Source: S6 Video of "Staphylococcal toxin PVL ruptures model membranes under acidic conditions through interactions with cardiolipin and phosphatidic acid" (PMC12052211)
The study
The authors study how the secreted toxin PVL acts on human macrophages, using purified toxin, model membranes and live infections.

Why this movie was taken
It is the wild-type bacteria movie in a set of three; the others use a mutant lacking PVL and the complemented mutant. Wild-type THP-1 cells (a human monocyte line, turned into macrophages with PMA) were infected with wild-type S. aureus (USA300 strain SF8300). By the methods, about 10 bacteria per cell were added for 30 min, then the cells were washed, treated with lysostaphin for 40 min against bacteria outside cells, washed again and imaged. Single panel, widefield, 10x objective: bright-field (grey), TMRM (red; mitochondria with membrane potential, and also bacteria) and Draq7 (blue; DNA of cells with a leaky plasma membrane, i.e. dead cells). Clock 00:00 to 12:00, read as h:min; 25 frames, so about 30 min apart, as in the methods (the caption says 15 min). Scale bar unlabelled; the related figure uses 50 µm.

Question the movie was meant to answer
What happens to the macrophages and the bacteria over time after infection, and when?

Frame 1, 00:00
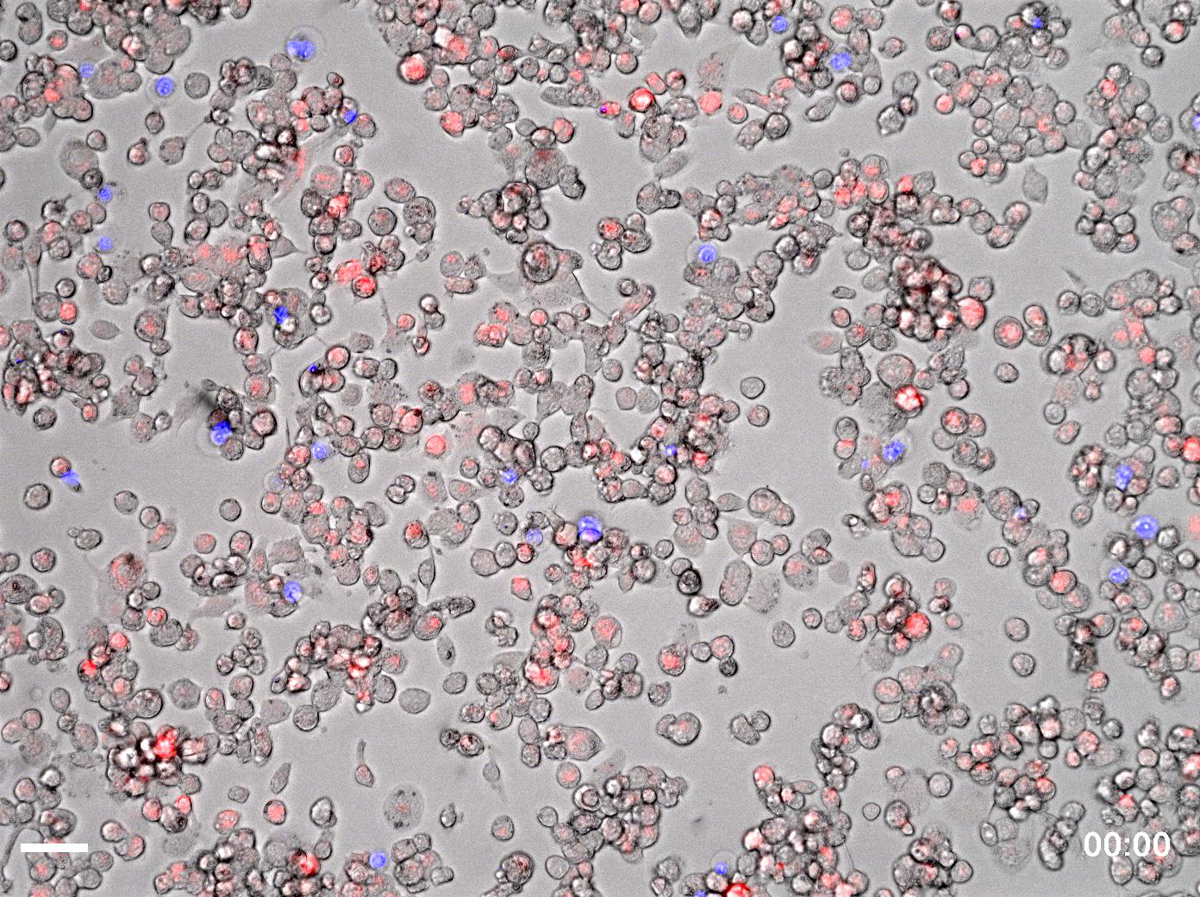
THP-1 macrophages engulf S. aureus into phagosomes, where acid, oxidants and enzymes should kill it. USA300 often survives this, and bacteria that persist inside can multiply and escape. This strain also secretes PVL, a two-component toxin: in other work, LukS binds human C5a receptors and recruits LukF to form a membrane pore. Lysostaphin should have removed most bacteria outside the cells, so what follows should start largely from those inside. The experiment asks whether macrophages contain them, or lose mitochondrial potential, then membrane integrity, and release them. Comparison with the PVL mutant is needed to assign any damage to the toxin.

At the start, the population is largely alive. Of many hundreds of cells, only a few dozen at most admit Draq7, probably killed during PMA treatment, infection or washing. Most cells keep sharp, intact outlines; many are rounded and clumped, while a few are spread or elongated, as adherent macrophages are. TMRM is retained in many cells but very unevenly, so mitochondrial potential, dye loading or cell thickness probably differs between them. Some of the brightest signal could include ingested bacteria, since TMRM labels both and this magnification cannot separate them. No bacterial growth is evident between the cells.

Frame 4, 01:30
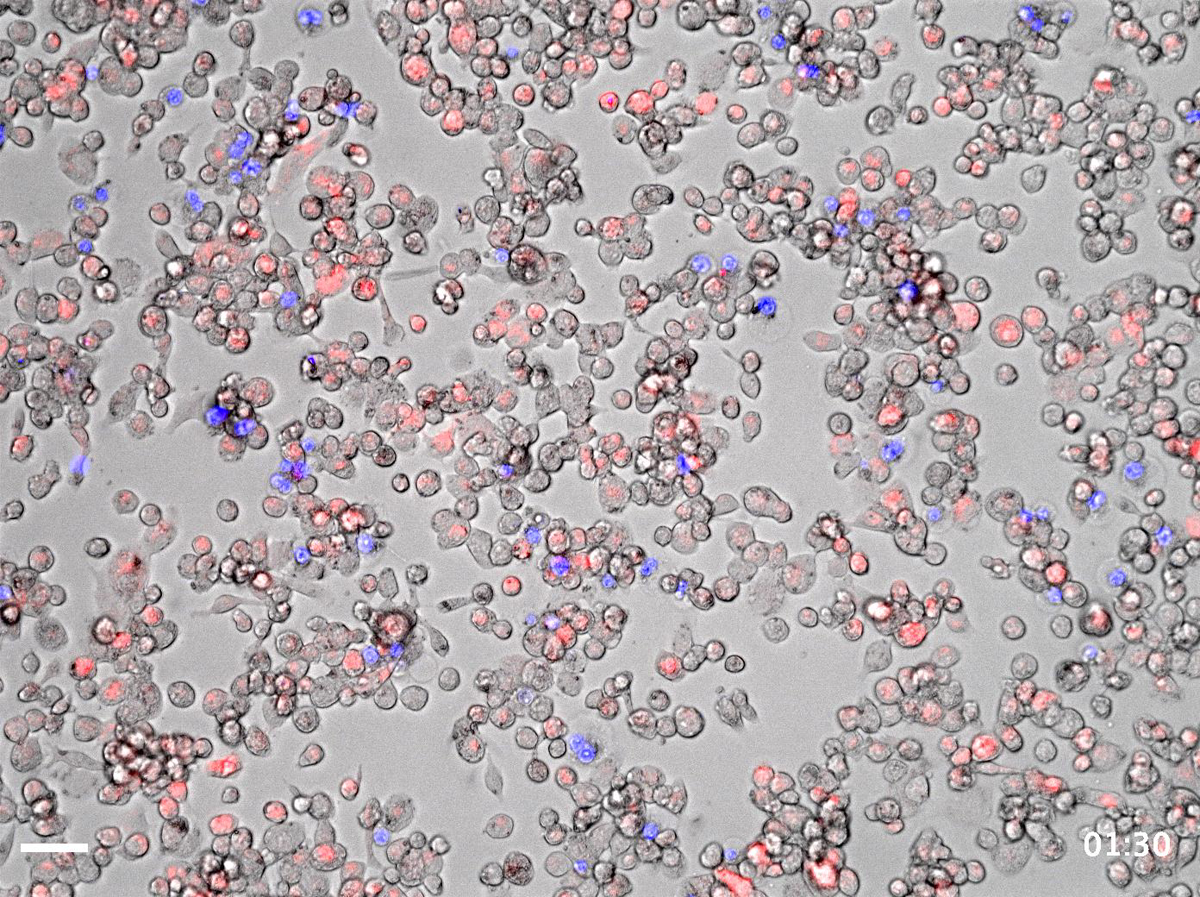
Macrophages have begun to lose plasma-membrane integrity, but only a minority: Draq7-positive nuclei roughly double, from a few dozen at most, and they accumulate at each time point rather than in one burst. New deaths are scattered, some in small groups within clumps, as expected if each cell fails on its own schedule according to its bacterial load. Local toxin release could also explain the groups. Several dead cells show a stained nucleus inside a pale, ballooned outline, which favours swelling and lysis over apoptotic shrinkage. PVL pores, other staphylococcal toxins or host pyroptosis could each do this.

Most cells still exclude Draq7 and many retain TMRM, so there is no population-wide mitochondrial collapse; living cells keep moving and regrouping. In a few dead cells, compact TMRM signal overlaps the Draq7 signal. Since leaky cells should not hold mitochondrial potential, this may be surviving bacteria, though an overlapping live neighbour is possible. No bacterial growth is evident between cells.

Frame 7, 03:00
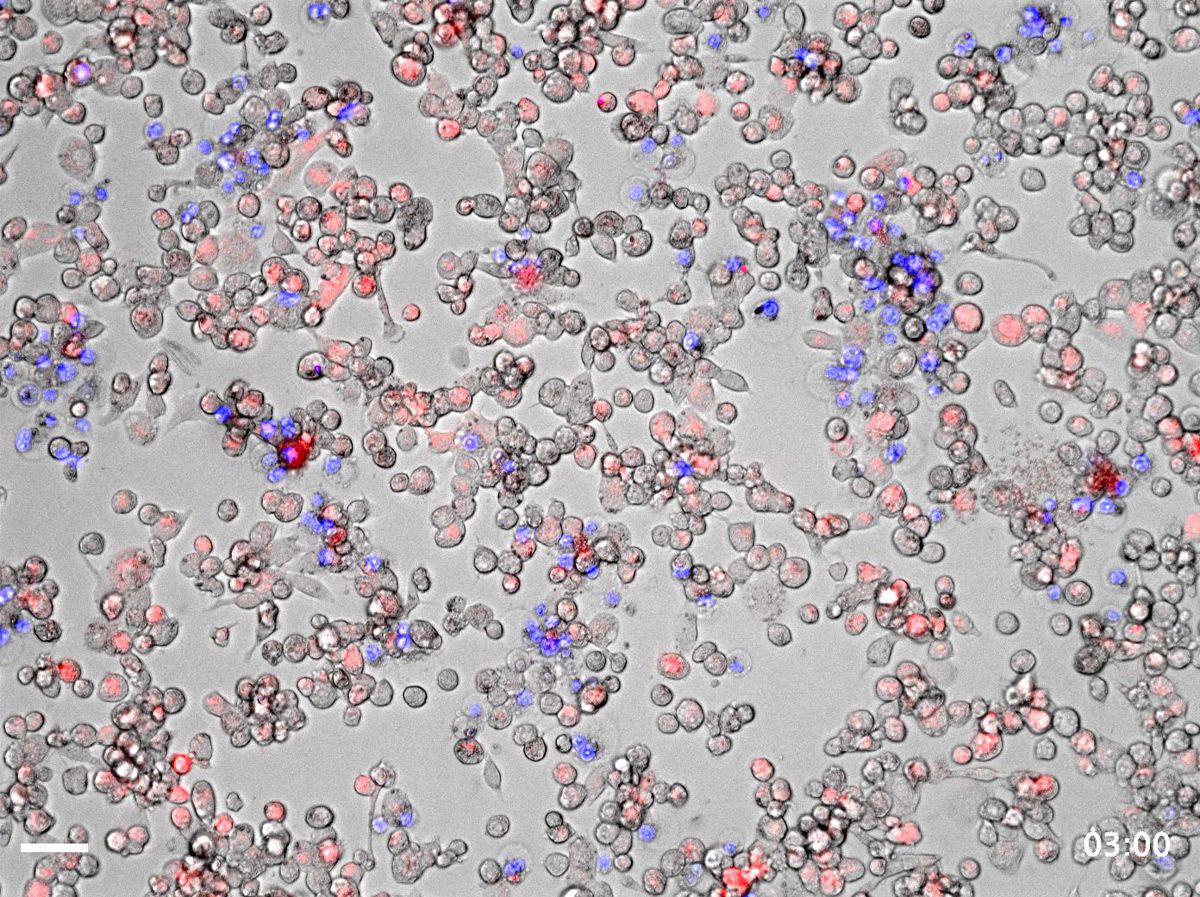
S. aureus is now multiplying in several places, and macrophages are dying in clusters rather than singly. Compact, granular TMRM-bright masses appear and enlarge beside or over Draq7-positive cells by 02:30–03:00, too intense and coarse for mitochondria. One grows from the dead group where TMRM already overlapped Draq7 at 01:30, supporting surviving bacteria there. This magnification cannot show whether each mass began inside a macrophage, though lysostaphin makes that likely.

At 03:00 a spray of fine granules lies between cells next to one such mass, absent half an hour before: probably bacteria released from a ruptured host, possibly with debris.

Draq7-positive cells have roughly doubled again, and a large clump and a neighbouring group fail mostly between 02:00 and 02:30, so death can be abrupt locally. That pattern suggests secreted toxin reaching neighbours, or similarly loaded cells failing together; some clusters die without an obvious bacterial mass. Most macrophages still exclude Draq7.

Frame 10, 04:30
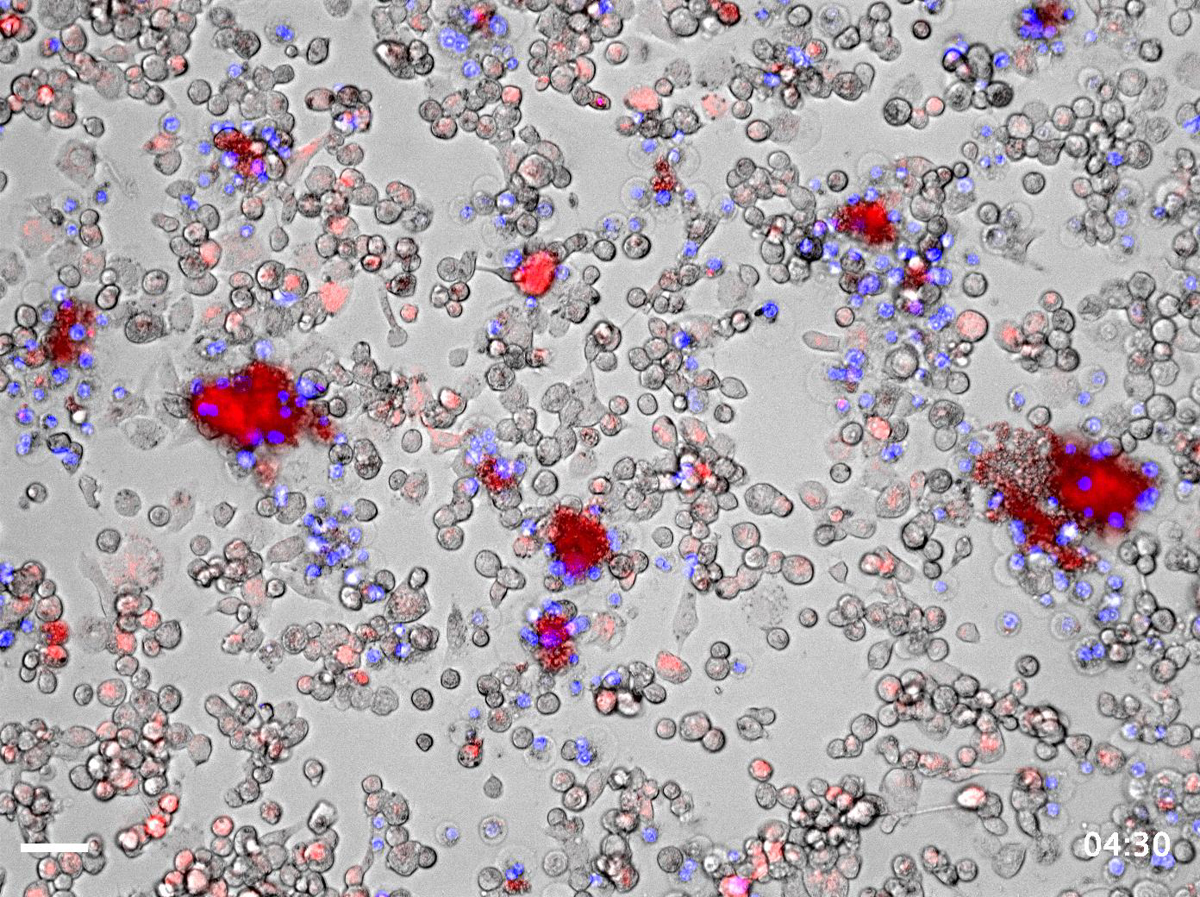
S. aureus has escaped containment and is growing as open colonies on dead macrophages. The two largest expand at least fivefold in area in 90 minutes and become thick enough to blur, so growth is fast and area underestimates it. Their edges pass the outline of any single macrophage and enclose Draq7-stained nuclei. The spray of granules seen at 03:00 coarsens and fills in with TMRM-positive grains, so it held live bacteria, not just debris.

Several clusters that were already Draq7-positive with little or no visible bacterial mass now contain growing colonies. There, membrane failure precedes visible outgrowth, so a large bacterial load is probably not needed to kill; a few intracellular bacteria making toxin could suffice. One dead cluster still shows no colony.

New Draq7-positive, ballooned cells appear beyond the largest colony without obvious bacteria beside them, which fits diffusing toxin but not specifically PVL. Most macrophages still exclude Draq7, although TMRM has dimmed in many, perhaps from depolarization or from bacteria taking up dye.

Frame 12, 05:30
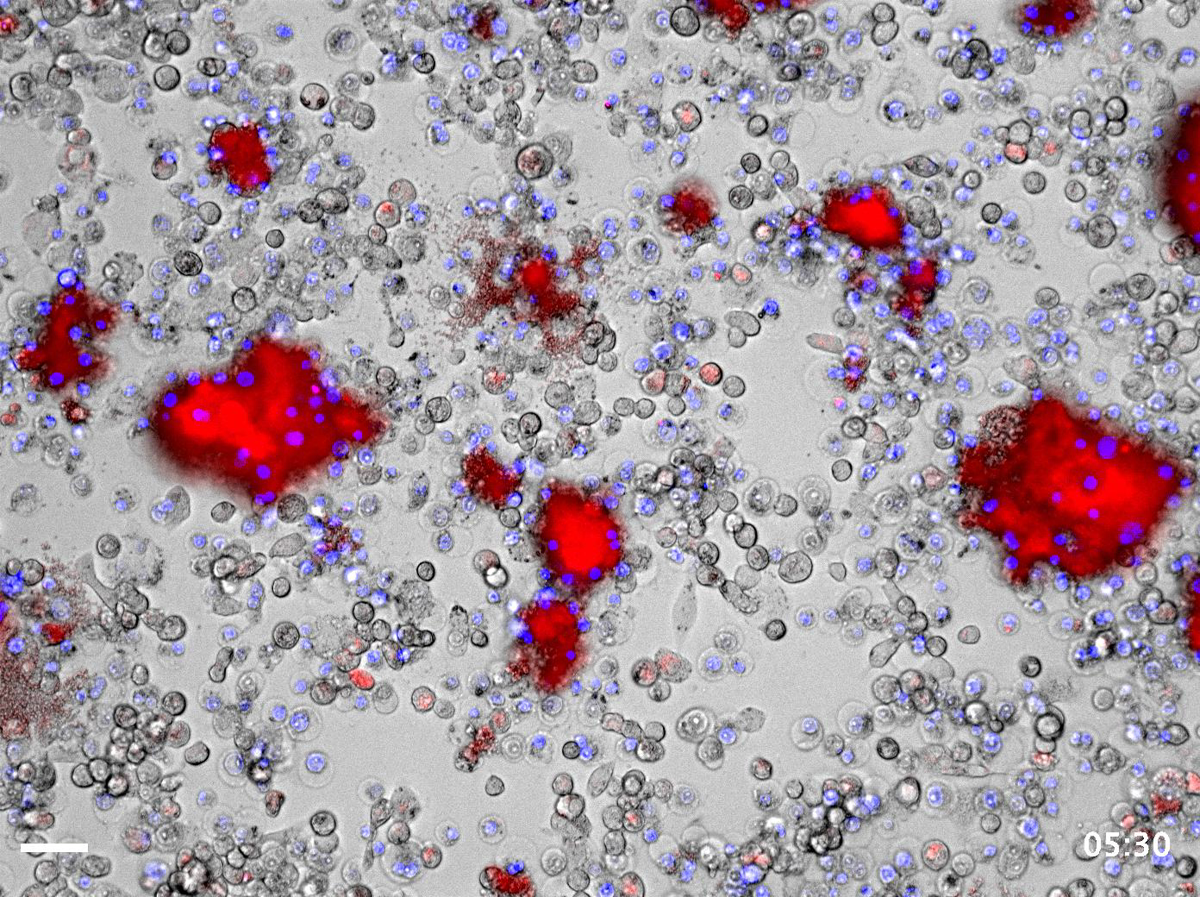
Macrophage death has shifted from local clusters to most of the field. The jump comes mainly between 05:00 and 05:30, when Draq7-positive, ballooned cells rise by more than half; death is densest beside colonies but also appears far from any, and perhaps half or more cells now leak. Such abrupt, widespread lysis fits secreted toxin crossing a lethal concentration in the shared medium, although host pyroptosis or hidden bacteria could contribute and PVL is not singled out. TMRM fades across most of the field by 05:00, while most macrophages still exclude Draq7. Depolarization may therefore precede leakage, but bacteria could also be depleting the dye.

Release also continues. One TMRM-bright mass has grown since 03:00 inside a single rounded outline, swelling about fourfold in area by 05:00 and overlapping Draq7 from about 03:30, so its host probably leaked well before it opened. By 05:30 it is a smaller core within a wide spray of granules, probably a bacteria-packed macrophage bursting. A second spray, present by 05:00, spreads beside a clump of unstained cells. The dead cluster that lacked a colony now carries TMRM-positive grains, strengthening the case that killing precedes visible outgrowth. The two largest colonies grow 2.5- to 3-fold in this hour, engulfing more dead nuclei, and another large colony expands into view at the field edge.

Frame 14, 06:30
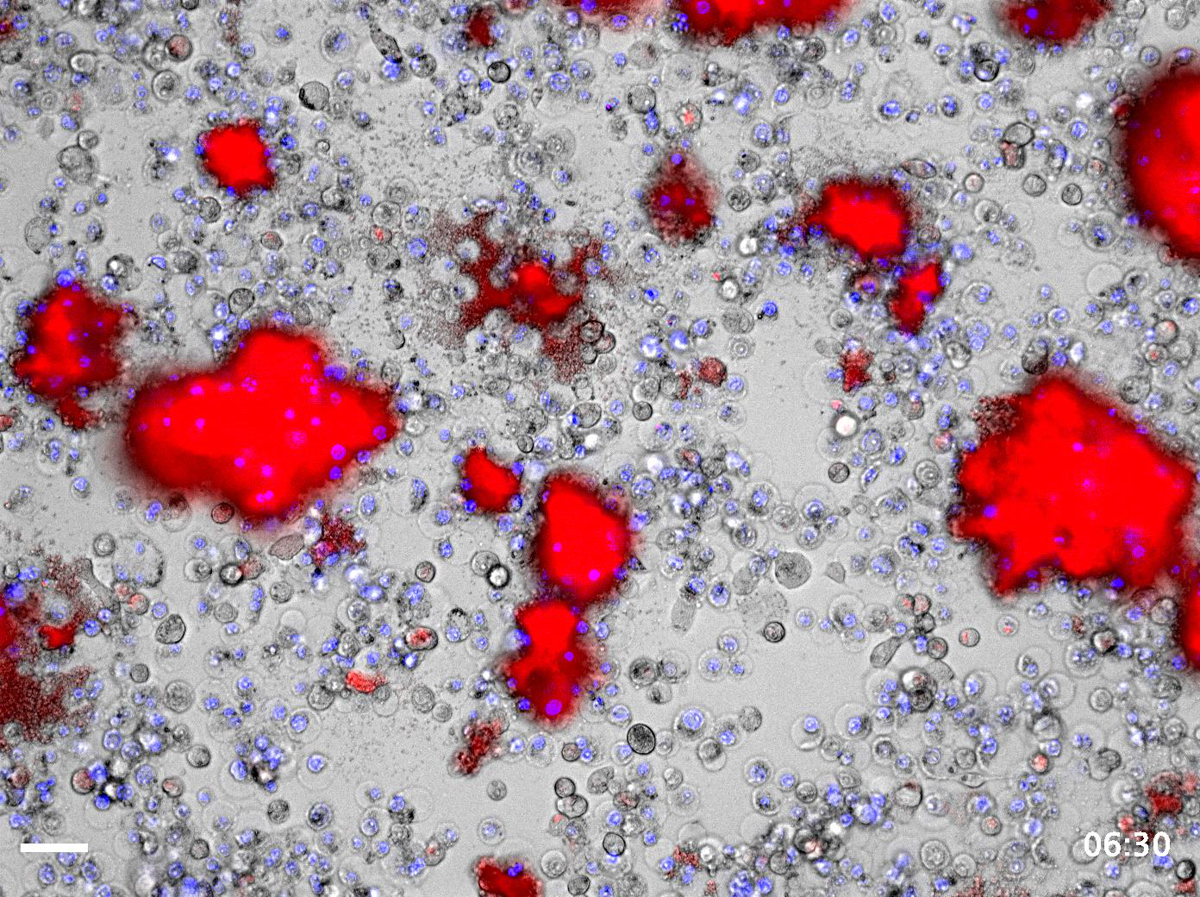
Macrophage lysis is approaching completion, and the bacteria now grow on a largely dead population. Clumps that still excluded Draq7 at 05:30 fill with stained nuclei, and sharp cell outlines give way to pale ghosts, partly by 06:00 and across most of the field by 06:30. Losing these holdouts within an hour, far from colonies as well as near them, supports a shared soluble toxin, though bacteria hidden inside cells or pyroptosis remain possible. A minority still exclude Draq7, perhaps because they are less sensitive or received less toxin.

S. aureus colonies still expand quickly but more slowly than in the hour before: most gain about 40–65% in area and brighten strongly in TMRM, while the colony that entered at the field edge roughly triples. They are probably thickening too, and may take up dye that dead macrophages no longer hold, which would also exaggerate their apparent spread. A second edge colony begins to enter at 06:30. Two neighbouring colonies now touch, and the burst-like spray fills into branched patches. Fine, mostly TMRM-negative grains become abundant between ghosts by 06:30; they could be dispersed bacteria, cell debris or both.

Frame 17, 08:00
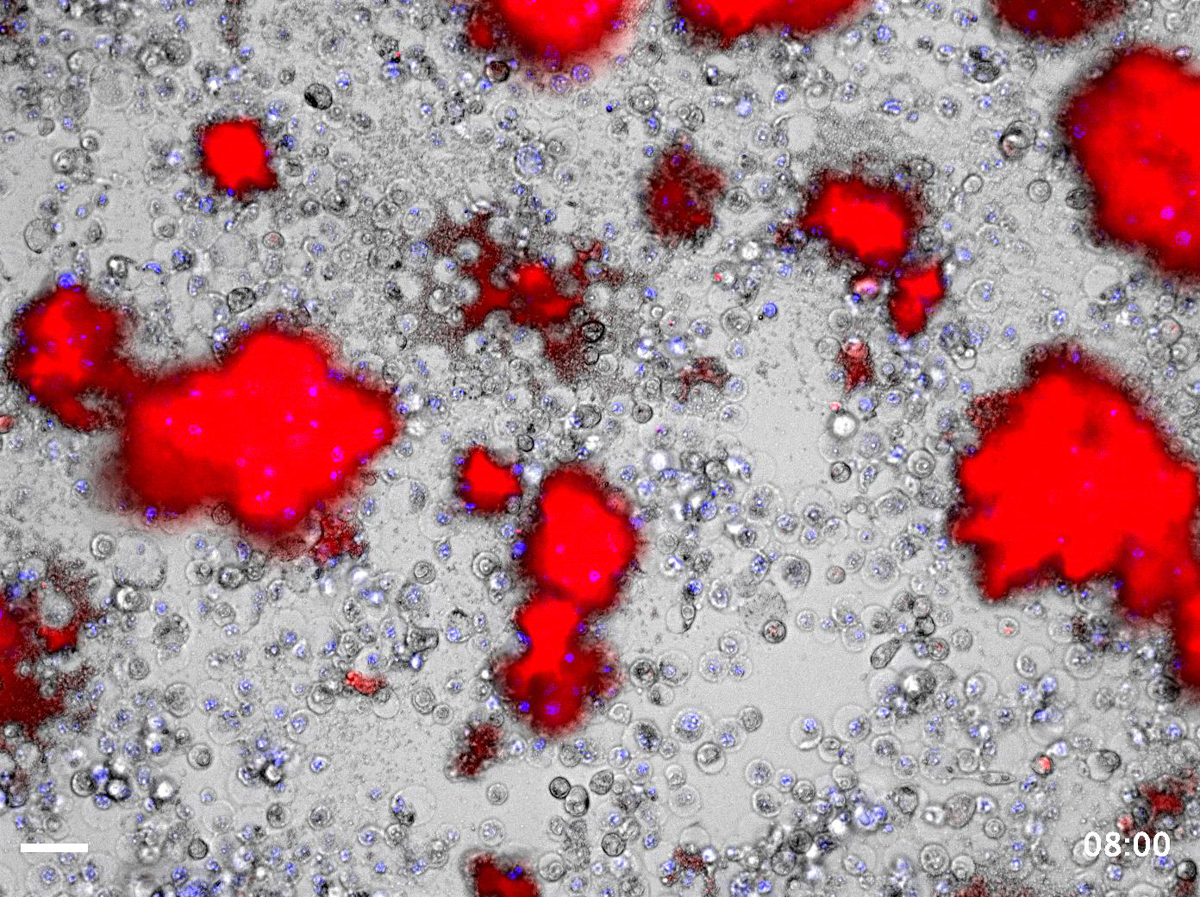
Macrophage killing is essentially finished, and the system is now S. aureus growing among corpses. Of the few cells that still excluded Draq7 at 06:30, some swell into pale ghosts by 07:30 and most lose their residual TMRM, but others keep sharp dark outlines at 08:00. Draq7 signal now falls across the field, as nuclei shrink to faint specks inside persisting ghosts. This is not recovery. Followed nuclei that had stained by 02:00 held a steady signal until about 06:30, and only then fade alongside the newly dead, so simple bleaching is unlikely to be the main cause. The dead cells are probably losing or degrading their DNA, perhaps through secreted staphylococcal nuclease, which degrades extracellular DNA in other work (PMC6849659), or host enzymes; dye shared among many more nuclei could contribute. Draq7 counts therefore no longer track death.

Colony growth slows unevenly. The two largest spread only about 10–20%, and one becomes bridged to its neighbour; several small ones hardly widen. The first edge colony nearly doubles, and the second advances well into view. Nutrient or dye limits could explain the slowdown, but thickening is hidden by saturated TMRM. Meanwhile, fine grains increase between ghosts and pack around their outlines. Because they merge with dim colony rims, many are probably bacteria carrying little TMRM, mixed with debris; low potential or shared dye depletion could explain the weak label.

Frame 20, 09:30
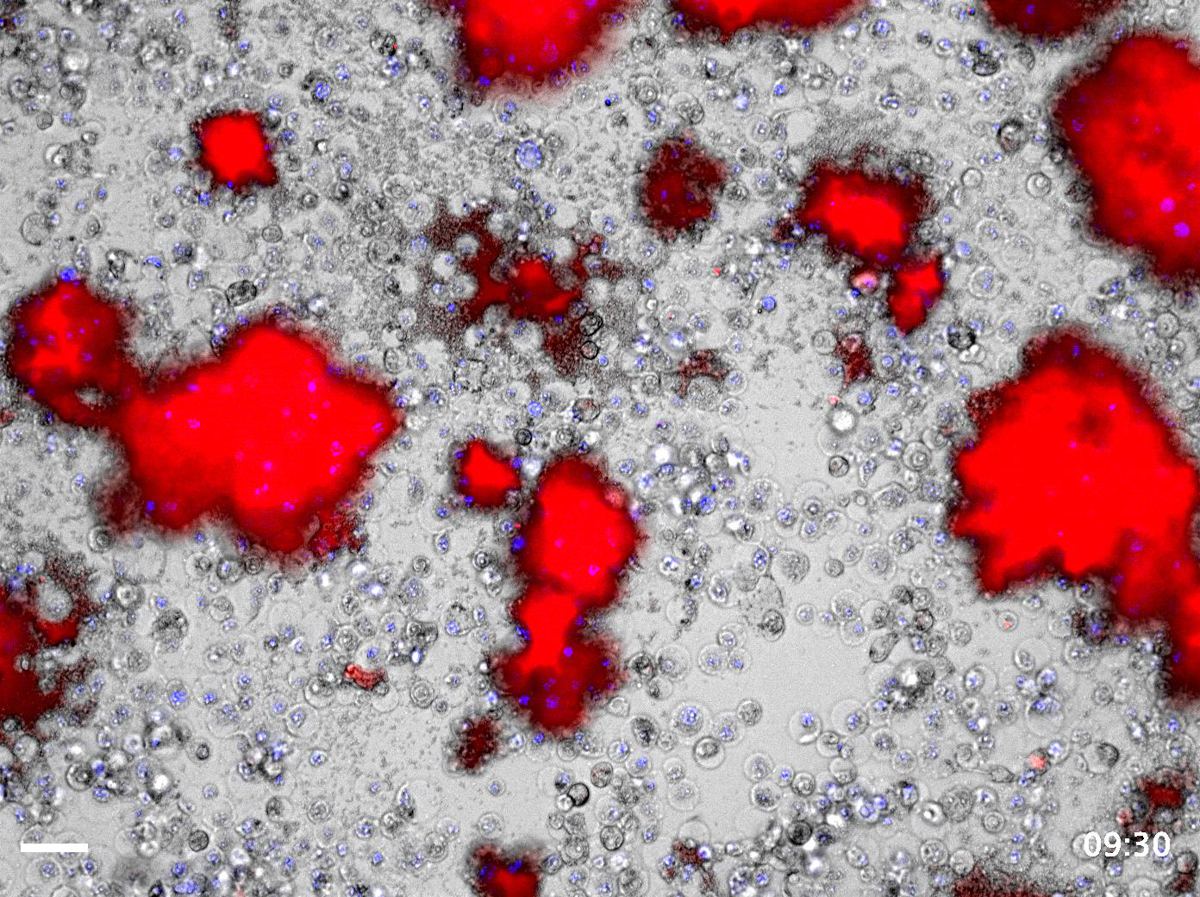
The system is nearing a plateau: the macrophages are almost all corpses, and *S. aureus* colonies persist with little further spread. Most large colonies gain only about 5–10% in area, but the second edge colony still widens by about a third, so growth has not stopped everywhere. Crowding, nutrient limitation or a shift toward stationary phase could slow the others, though thickening would still be hidden by saturated TMRM. The core of the burst-derived patch and some small colonies dim slightly, perhaps from falling bacterial membrane potential, dye competition or bleaching.

A few of the remaining dark, sharply outlined cells disappear or become pale ghosts by 09:00–09:30, so resistant macrophages are probably still lysing, although some may detach. At least one rounded cell keeps bright TMRM and excludes Draq7 through 09:30, beside an elongated cell with a long process, so a few hosts are probably alive. Draq7 remains as faint specks in ghosts that hardly move, consistent with an otherwise dead population.

Between the ghosts, weakly labelled grains become more numerous and gather into small clumps in formerly clear spaces. This supports dispersed bacteria settling, multiplying or aggregating, with debris probably mixed in, so bacterial expansion may continue outside the TMRM-bright colonies.

